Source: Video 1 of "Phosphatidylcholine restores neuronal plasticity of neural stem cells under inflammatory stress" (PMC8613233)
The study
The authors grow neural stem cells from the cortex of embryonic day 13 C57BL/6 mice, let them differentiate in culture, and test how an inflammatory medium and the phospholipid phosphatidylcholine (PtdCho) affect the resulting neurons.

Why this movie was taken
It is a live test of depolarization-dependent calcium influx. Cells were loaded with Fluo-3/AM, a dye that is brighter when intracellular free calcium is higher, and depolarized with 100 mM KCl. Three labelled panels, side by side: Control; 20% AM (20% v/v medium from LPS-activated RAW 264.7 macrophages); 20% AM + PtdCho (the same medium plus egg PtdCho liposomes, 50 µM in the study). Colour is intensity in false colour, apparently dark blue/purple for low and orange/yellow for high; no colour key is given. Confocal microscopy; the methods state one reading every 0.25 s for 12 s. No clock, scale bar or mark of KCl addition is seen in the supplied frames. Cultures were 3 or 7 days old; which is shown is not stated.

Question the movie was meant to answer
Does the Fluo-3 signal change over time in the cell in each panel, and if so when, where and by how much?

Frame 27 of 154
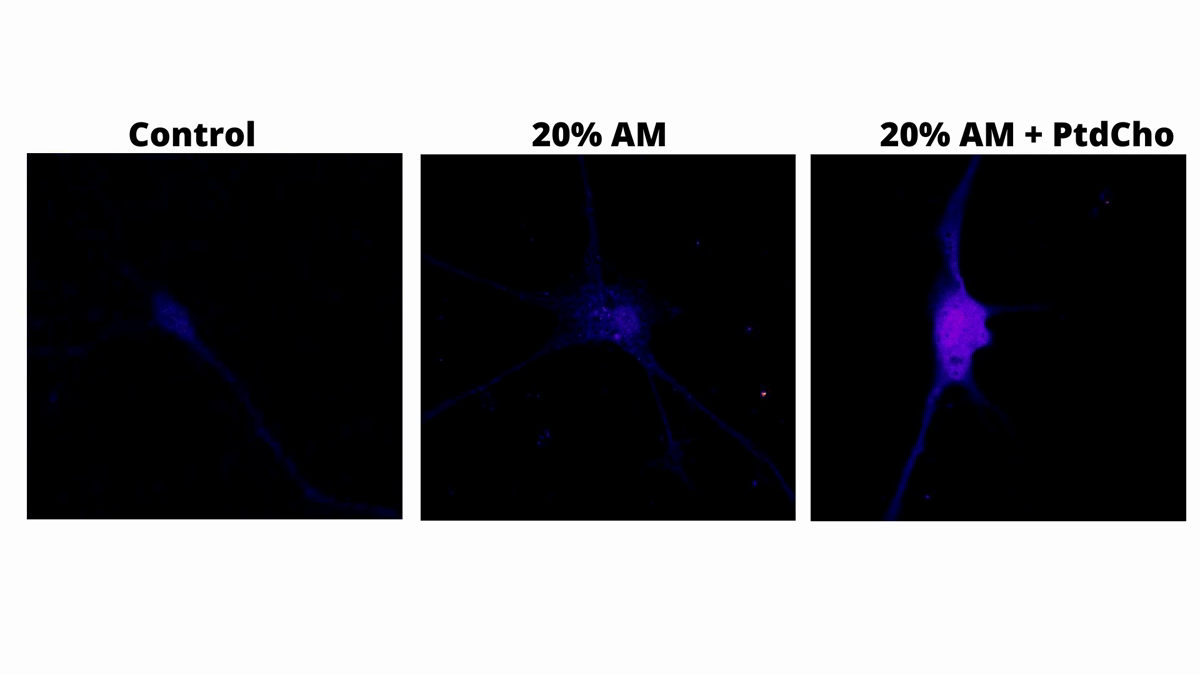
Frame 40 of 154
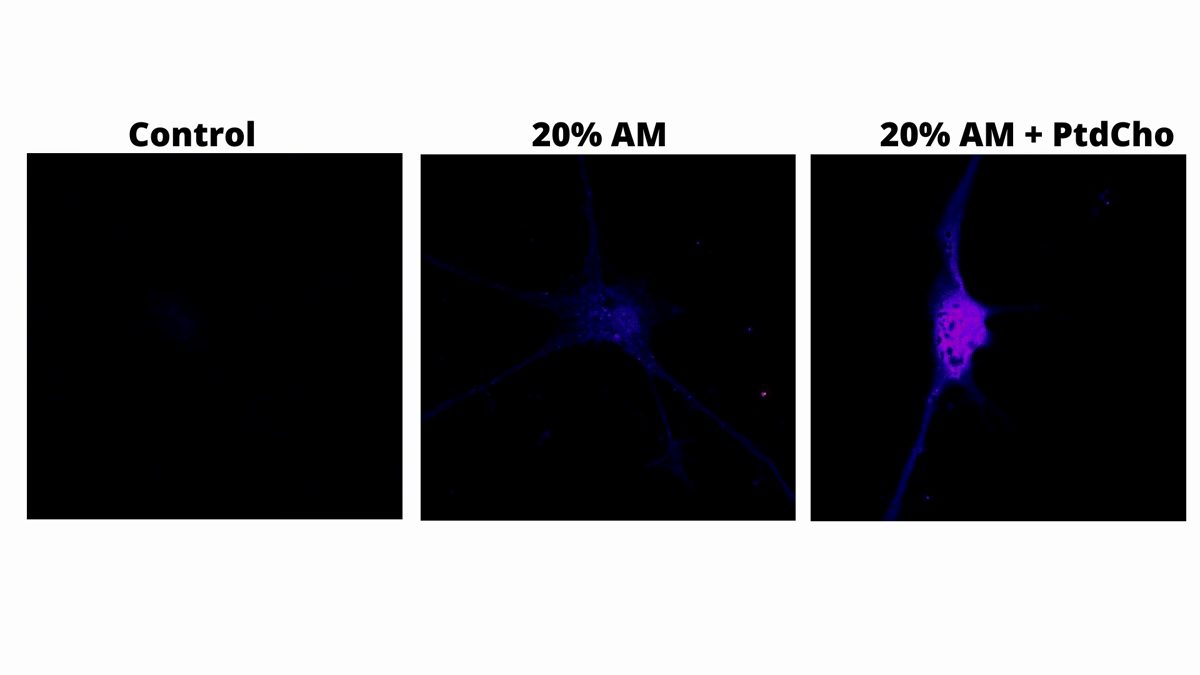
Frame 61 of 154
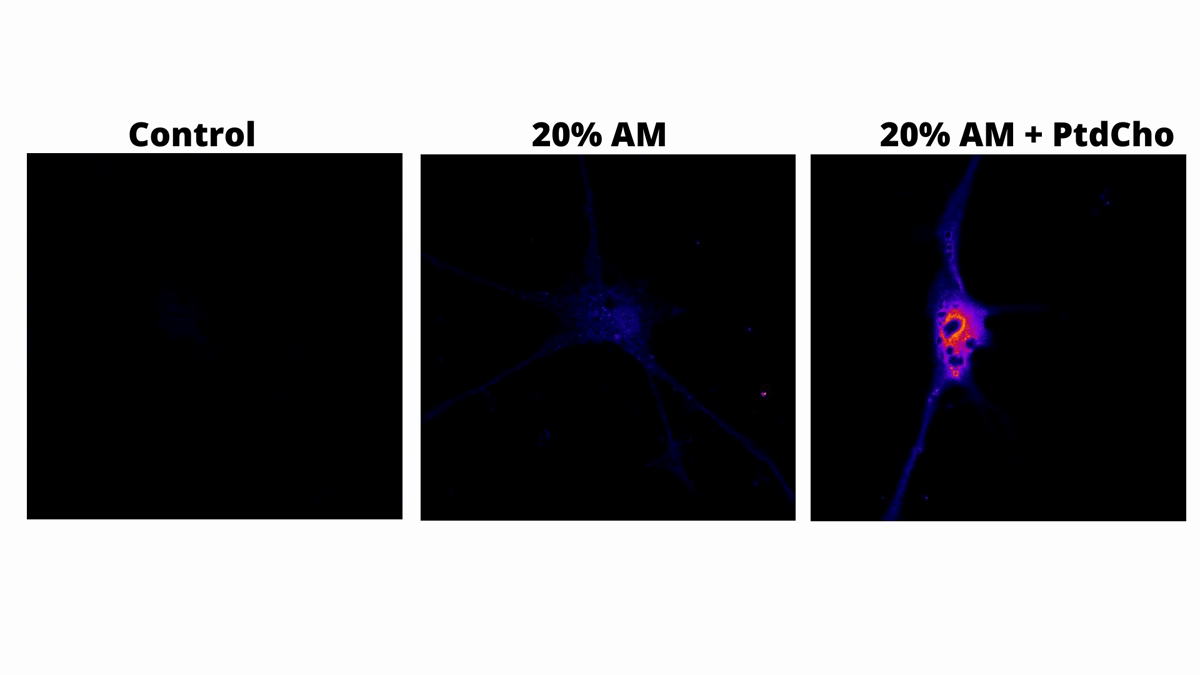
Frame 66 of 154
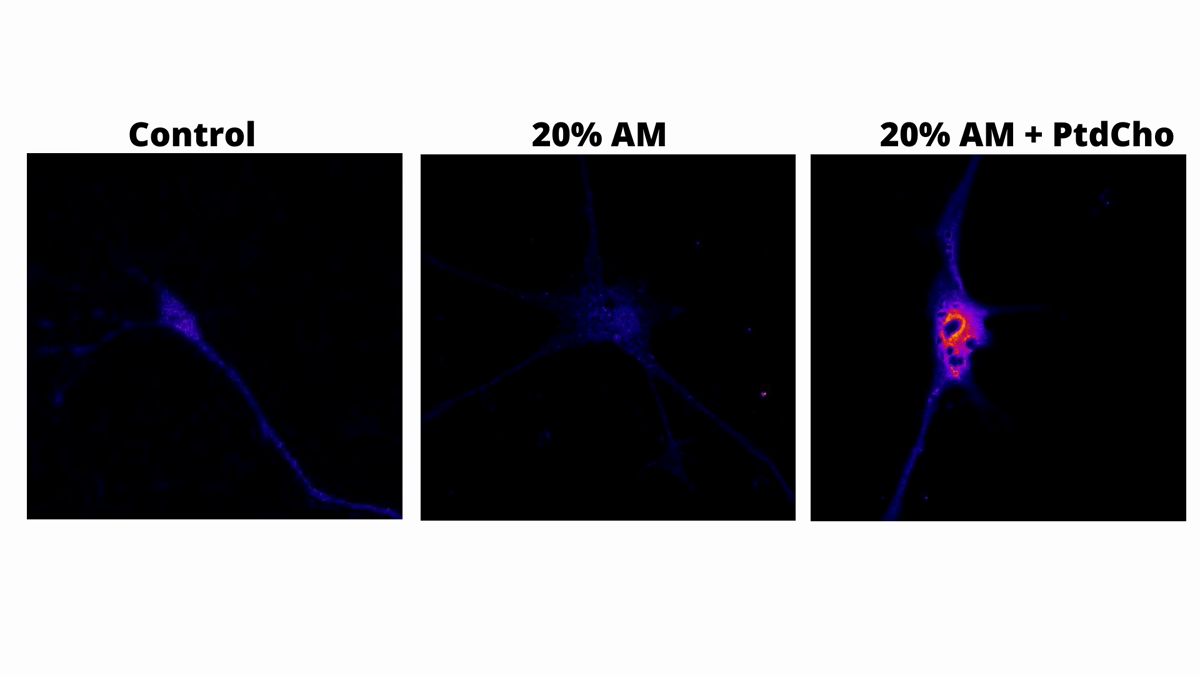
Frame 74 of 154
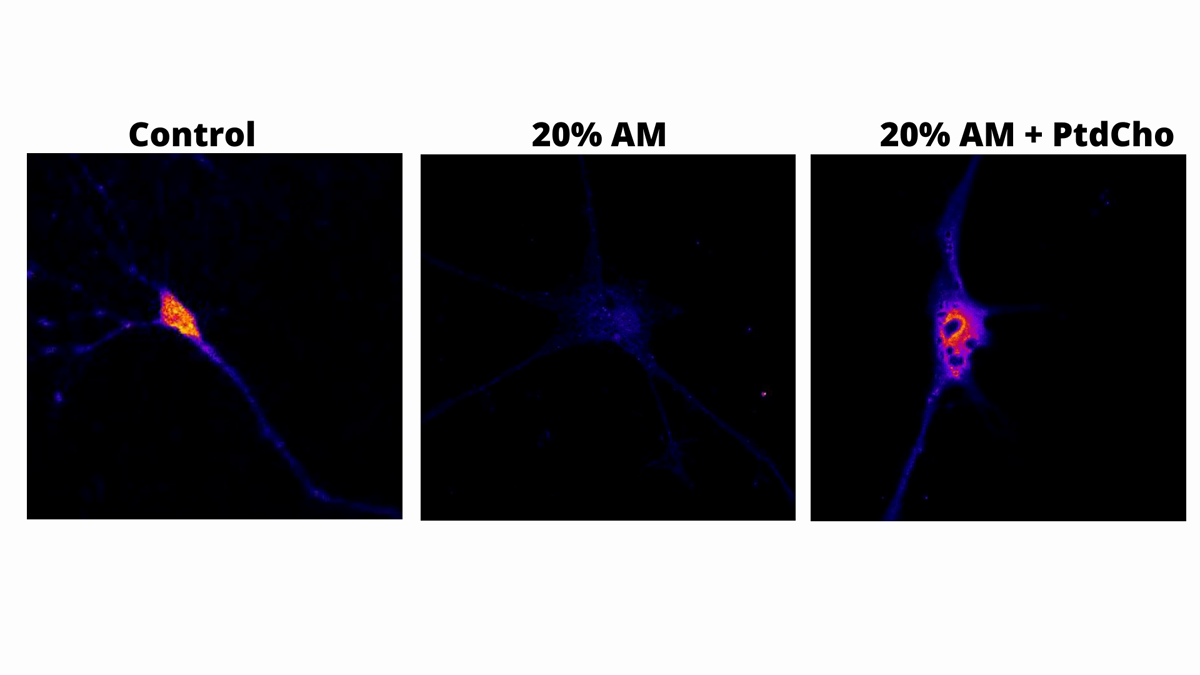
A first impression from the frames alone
Rounded dye-excluding spaces appear almost at once in the soma as the Fluo-3 signal rises. Seen: the soma is nearly uniform up to frame 39, apart from one paler patch low in the soma. At frame 40 it holds many dark rounded gaps, and by frame 48 a large dark oval sits inside a bright rim. The oval's interior falls to less than half its earlier brightness while the cytoplasm around it doubles, and the cell outline and processes stay in place. Established: a cytosolic calcium rise can raise contrast around existing organelles, but it cannot darken their interior. Inference: either the optical section changed, or vacuoles or endolysosomes swelled within one or two readings when high potassium arrived. Lipid droplets built from the supplied phosphatidylcholine could be present but are unlikely to form this fast. If the spaces are real and specific to PtdCho, liposome uptake leaves a compartment that reacts to depolarization or osmotic change. It would also bias any whole-soma calcium measurement.

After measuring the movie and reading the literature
Dark holes may come from a focus shift
In the one nerve cell filmed after inflammatory medium plus phosphatidylcholine, dark dye-free holes appeared within about two readings as its calcium dye brightened, and a change in the optical slice or cell shape explains this somewhat better than new vacuoles, though the movie cannot settle it.

What would settle the cause, a z-stack or a volume dye through KCl addition, does not exist. What follows is one event in one cell.

The event is real. For nine readings the PtdCho neuron's soma is nearly uniform. At frame 40 about nine dark gaps appear; by frame 44 a dark oval about 5 um across sits in a rim that has nearly doubled. Its interior falls from 55 to 21, so contrast around an unchanged object is not enough. Later the oval halves in area.

Are these new spaces? Three of seven soma holes, and two in the upper process, are faintly present beforehand at the same positions. Four of seven, including the largest, have no clear earlier trace. That count is uncomfortable for a pure focus account and keeps true swelling open.

The rest of the cell gives the stronger clue. At frame 44, 19 of 66 neurite blocks brighten and 14 dim, against at most four and two in the quiet readings. They are arranged in space: left side up, right side down, even across the width of the upper process. The thin right process drops by a quarter, then recovers, and the soma's section shrinks by 12%. A calcium rise or vacuole swelling in the soma does not predict this; a shifted or tilted section, or a change in cell shape, does.

Other tests are mixed. Three of eleven gaps at frame 40 are gone at frame 44, but seven deepen, and the three are tiny. Blurring the later image does not recreate the earlier one, so a different plane, not just poorer focus, would be needed. The lower process does not move.

The control panel fades almost completely and returns, which I infer to be focus loss. The AM cell dims in the same two readings, yet its fine pattern hardly changes, so it is not good evidence of a plane shift.

PtdCho specificity is untested: one cell per condition, no PtdCho-only panel, and the authors describe vacuoles in AM neurons. Fig. 6b shows the holes without comment. Known hypotonic vacuoles take far longer; fast high-potassium swelling in slices is whole-cell.

I favour a changed optical section over real shape change or vacuole swelling, at modest confidence. The practical point is firmer: in this cell the Fluo-3 signal is mixed with geometry, which a single-wavelength dye cannot separate.

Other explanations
1. True fast swelling of vacuoles (endolysosome, ER or other), about 22%. For: 4 of 7 holes have no clear prior trace; interior falls about 60%; oval grows k9 to k10 and later partly closes; 7 of 11 gaps deepen. Against: 3 of 7 pre-exist; about 0.5 s for a 5 um space; does not explain the left-up, right-down pattern in processes. Organelle identity untested.
2. Real change of cell shape or height (for example osmotic shrinkage) around pre-existing spaces, about 19%. For: 12% smaller section, sideways shift of upper process only. The retrieved Methods passage does not say NaCl was replaced by KCl. Against: right-hand processes dim rather than concentrate. Hard to separate optically from the best explanation.
3. Calcium contrast alone, about 2%. Against: interior darkens absolutely.
4. Colour-table, compression or splice artefact, about 2%. Against: holes last 26 readings and appear in Fig. 6b.
5. New lipid droplets from PtdCho: very unlikely at this speed (inference); old droplets could be what is exposed.
PtdCho specificity: untested, n = 1 cell per condition and no PtdCho-only panel.

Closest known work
Nearest opened paper on vacuoles: PMC11599563: hypotonic vacuoles in 3T3/HeLa, visible after about 30 min, LAMP-1 positive; it cites kidney-tubule vacuolation within 5 min. Same: dye-excluding, reversible vacuoles. Differs: hypotonic, much slower, not neurons.
PMC8613233 (source, opened): vacuoles in AM neurons stated, holes pictured in Fig. 6b uncommented.
PMC8536653 (opened, passages): neurons begin to swell within seconds in high-K spreading depolarization. Same: speed, high K. Differs: whole-cell swelling in slices.
PMC2763293 (opened): unlike ratio dyes, single-wavelength dyes are not independent of optical path length.
PMC2668765, PMC5902880 (search openings only): ER fission after NMDA; cistern changes within 30 s of 90 mM K+.
Left as new only if the swelling were real: holes of up to about 5 um within about 0.5 s of a presumed KCl addition. Searches for liposome-related vacuoles returned nothing matching.

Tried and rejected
AM dimming as evidence of a plane shift: rejected. 23 of 24 blocks dim, median 0.79, at k10, but the fine pattern barely changes (consecutive r 0.944 -> 0.923 -> 0.926, low 0.905) and no holes appear, so dimming there may not be focus.
Simple defocus of the k10 plane: fails (best r 0.46).
Rank correlations of oval refilling with thin-process recovery (0.92-0.97): not used, since the rim trends equally.
White-border ROIs (14 soma lines), misplaced control/AM ROIs and local half-threshold areas (mostly zero) discarded. First AM hole count gave 0 with a log offset that hides dim cells; a smaller offset gives 20-25 across the whole AM cell and 1 -> 7 in the PtdCho soma, areas not equal.

